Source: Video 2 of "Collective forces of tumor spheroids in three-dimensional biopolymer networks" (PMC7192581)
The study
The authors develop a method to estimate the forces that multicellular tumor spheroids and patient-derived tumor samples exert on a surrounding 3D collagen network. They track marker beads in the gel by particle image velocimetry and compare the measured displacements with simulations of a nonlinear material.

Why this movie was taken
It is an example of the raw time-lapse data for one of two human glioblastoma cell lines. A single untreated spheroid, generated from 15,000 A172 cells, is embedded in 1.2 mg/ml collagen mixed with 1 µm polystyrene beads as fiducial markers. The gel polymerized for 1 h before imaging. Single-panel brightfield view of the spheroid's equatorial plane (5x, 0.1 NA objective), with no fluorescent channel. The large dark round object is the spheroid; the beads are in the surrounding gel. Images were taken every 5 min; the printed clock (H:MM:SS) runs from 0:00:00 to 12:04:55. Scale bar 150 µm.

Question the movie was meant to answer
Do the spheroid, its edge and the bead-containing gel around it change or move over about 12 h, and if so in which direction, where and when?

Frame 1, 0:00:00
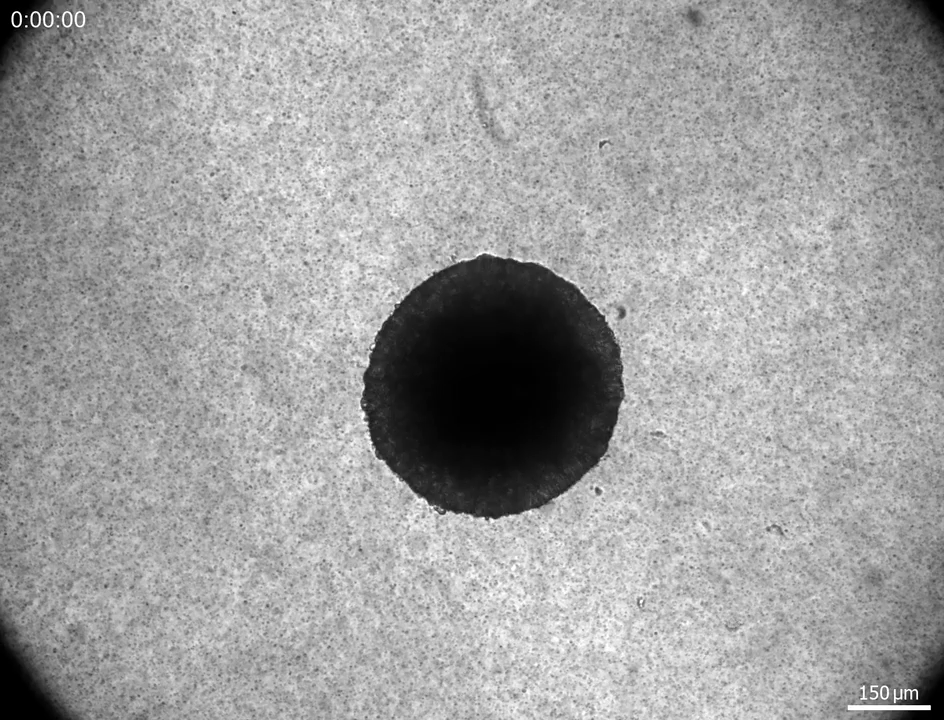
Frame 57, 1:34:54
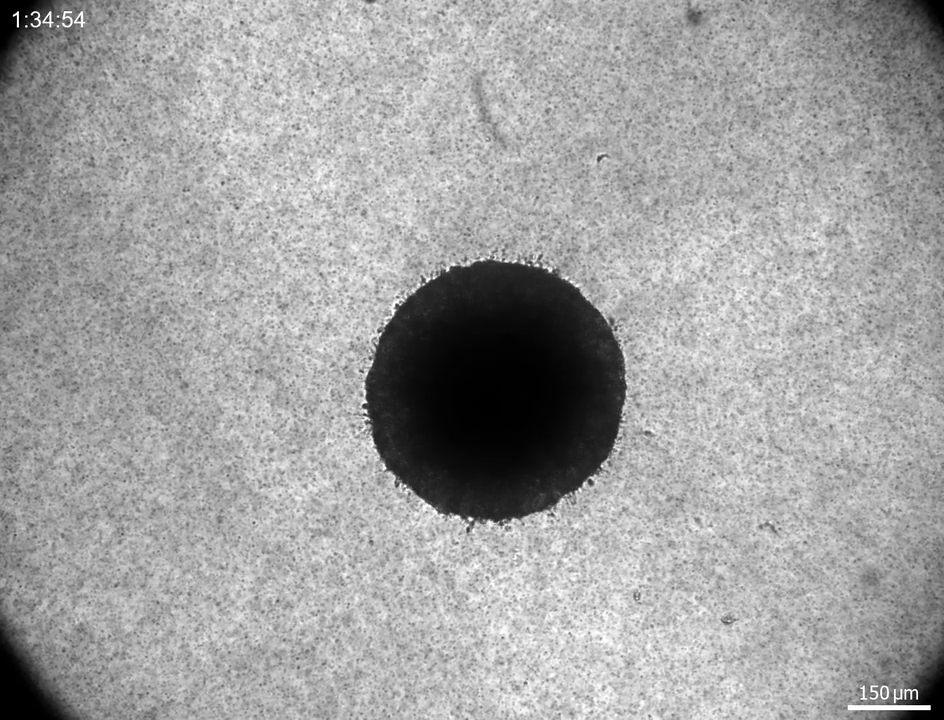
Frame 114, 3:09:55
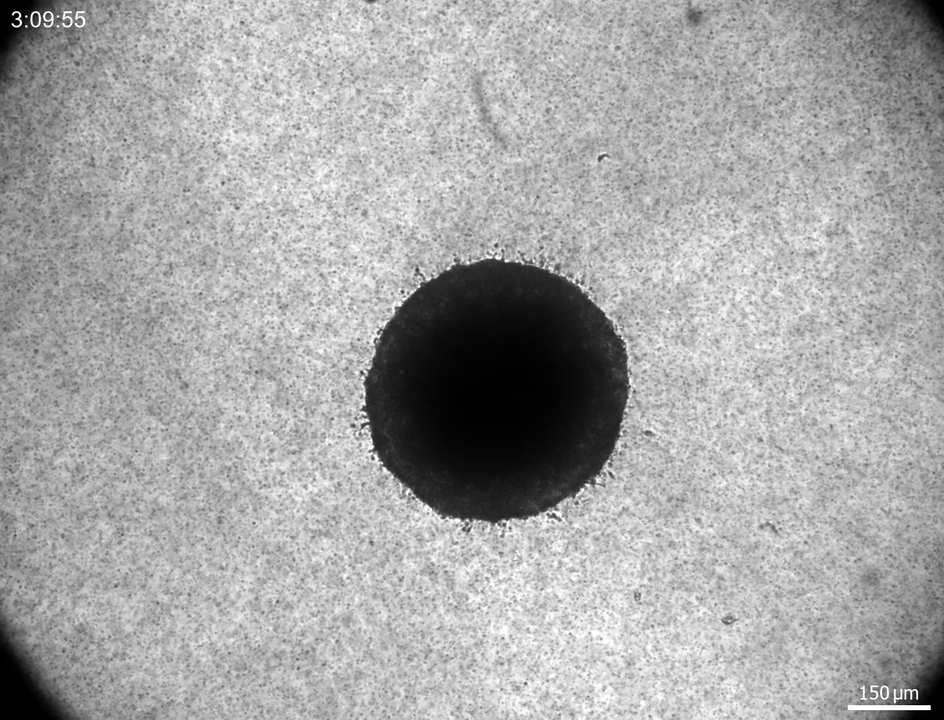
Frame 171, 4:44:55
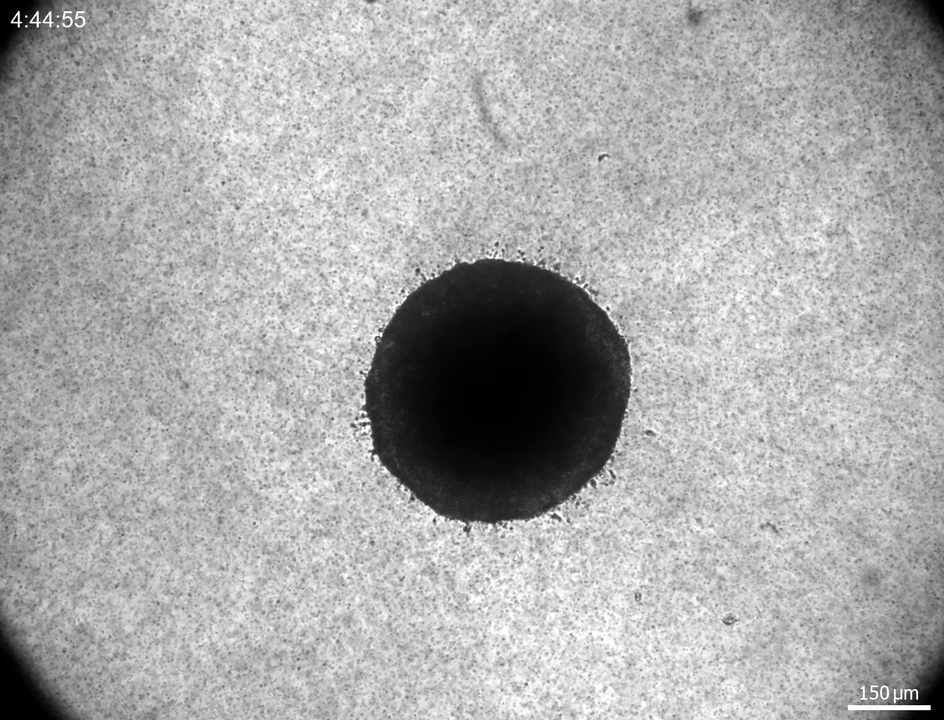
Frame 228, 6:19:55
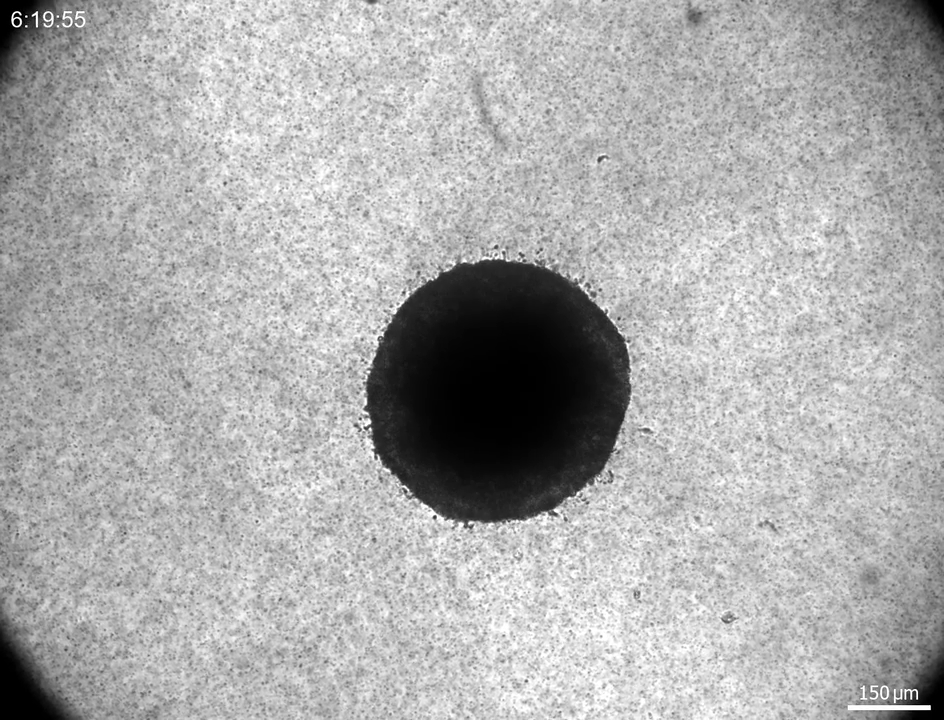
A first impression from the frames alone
A gel layer tens of micrometres thick is taken up at the margin, yet no obvious bead-dense collar forms. Seen in frames: the particle beyond the right flank starts roughly 65-75 µm from the margin (my estimate from the scale bar) and lies almost on it by about 10:20, while the spheroid's diameter changes by only 1-2%. The gel that separated them has collapsed to almost nothing, but the margin shows scattered bodies and spikes rather than a continuous dark shell of beads. Inference: the matrix may be squeezed out of plane, packed into a thin layer that brightfield cannot resolve, drawn between or under surface cells, or degraded and internalized. Surface cells could also be overrunning matrix while the outline stays constant. The notes treat the gel as hauled inward but do not account for where it goes.

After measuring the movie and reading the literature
Gel piles up unseen at a spheroid's edge
In one movie, a ball of glioblastoma cells pulls in about 60 µm of surrounding collagen gel over 12 hours without shrinking, yet the picture shows only a broad, mild dimming and not the dense rim of beads that simple geometry predicts; where the gel ends up cannot be seen.

What cannot be tested comes first: one bright-field plane of one A172 spheroid cannot show where the gel goes, and there is no inhibitor or non-contractile control.

The motion the reader saw is real. The one tracked particle starts 80 µm from the margin (centre to edge), pauses from about 2 to 5 h and ends 13 µm away, touching the edge zone only after about 11 h. It did not slide: 8 of 8 neighbouring patches moved 42-59 µm. It is not drift: 10 of 10 far patches moved inward from different sides. The spheroid meanwhile went from 470 to 477 µm across, so the edge did not retreat to make room.

Inflow is nearly uniform from about 146 µm down to about 20 µm from the margin; nearer, spikes spoil tracking. About 59 µm of gel passes the 20 µm line. Held in that rim, it would be four- to five-fold denser.

The image shows less. There is a broad dimming, to about 90 %, which the reader did not note. Relative to gel 30-80 µm out, the rim was about 5 % darker at frames 72-216 but only 2 % darker at the end, ranging from 8 % darker to 3 % brighter by sector. Planted beads show that four-fold enrichment spread over 4-20 µm should give 15 %, and packed into 8 µm about 8 % while widening the outline by about 5 µm. The observed widening was 6 µm.

I therefore favour ordinary compaction into a thin layer hidden by spikes and silhouette, at 0.55. Two results speak against it: the end-of-movie rim is too bright even for the thin layer, and the rim contrast weakened while more gel arrived. Lamp and focus changes then may be the reason. Matrix passing beneath or between surface cells stays open; degradation and out-of-plane loss are untested.

Inflow without shrinkage recurs in 3 of 3 other bright-field movies measured, but all three have an invasive fringe, so the missing collar could be tested in none, and inflow fades near their margins.

The paper reports inward deformation and the A172 resting period, models a contracting inclusion, and does not follow diameter or rim density in what I read. The nearest opened paper, PMC11069407, already shows inward gel, swelling treated glioblastoma spheroids and beads gathering at the surface. What is left is one untreated spheroid with a measured inflow and no matching bright-field collar: a modest new case of a known kind.

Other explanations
1. Surface cells envelop incoming matrix, so it lies under or between them. For: no rim excess at the end; flow persists to about 18 µm; outline constant; 2 dark bodies near the margin at frame 1 reached it and could no longer be told from spikes. Against: the 1 particle tracked to the end stalls visibly on the margin; no internal structure visible. About 0.22; overlaps with the best explanation.
2. Degradation or internalisation. Untested. Polystyrene beads would survive collagen breakdown, so bead uptake would also be needed. About 0.08.
3. Out-of-plane squeezing. Untested, one plane only. Spherical pulling should bring gel in from above and below too. About 0.08.
4. Artefact. Sliding and drift excluded, but brightness, saturation (2 % of far pixels at the end) and contrast changed after about frame 250, so differences of a few per cent are unsafe. About 0.07 that the missing rim excess is optical only.

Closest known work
Nearest: PMC11069407 (opened by word search, not in full). Glioblastoma spheroids in collagen; gel moves inward even when treated spheroids swell, fluorescent beads accumulate at the surface, and a highly compressed zone is modelled. Same: cell class, collagen, beads, inward gel with a non-retreating mass. Differs: untreated controls there shrink. Left as new: one untreated A172 spheroid of near-constant size, with a measured inflow budget and no matching brightfield collar.
PMC11078555 (opened by word search): collagen accumulates round contractile MCF-10A spheroids that stay compact; no bead budget.
PMC12242829 and PMC11244807 (not opened, abstracts only): models of collagen densification.
PMC7192581: the source, opened.

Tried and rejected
First segmentation threshold failed, redone at 90 grey levels. Bead counting as a density test: saturates with planted beads, replaced by brightness ratios. My first control was planted in the last frame, already spiky; repeated in frame 1 and with a thin layer. My earlier statement of a 1-3 % rim excess held only for the end; it was about 5 % at frames 72-216. Tracks end by my own rule at about 15 µm. Late falls in bead counts in Videos 4 and 12 may be focus or fringe, so not evidence of loss. Two dark bodies near the edge cannot be followed.

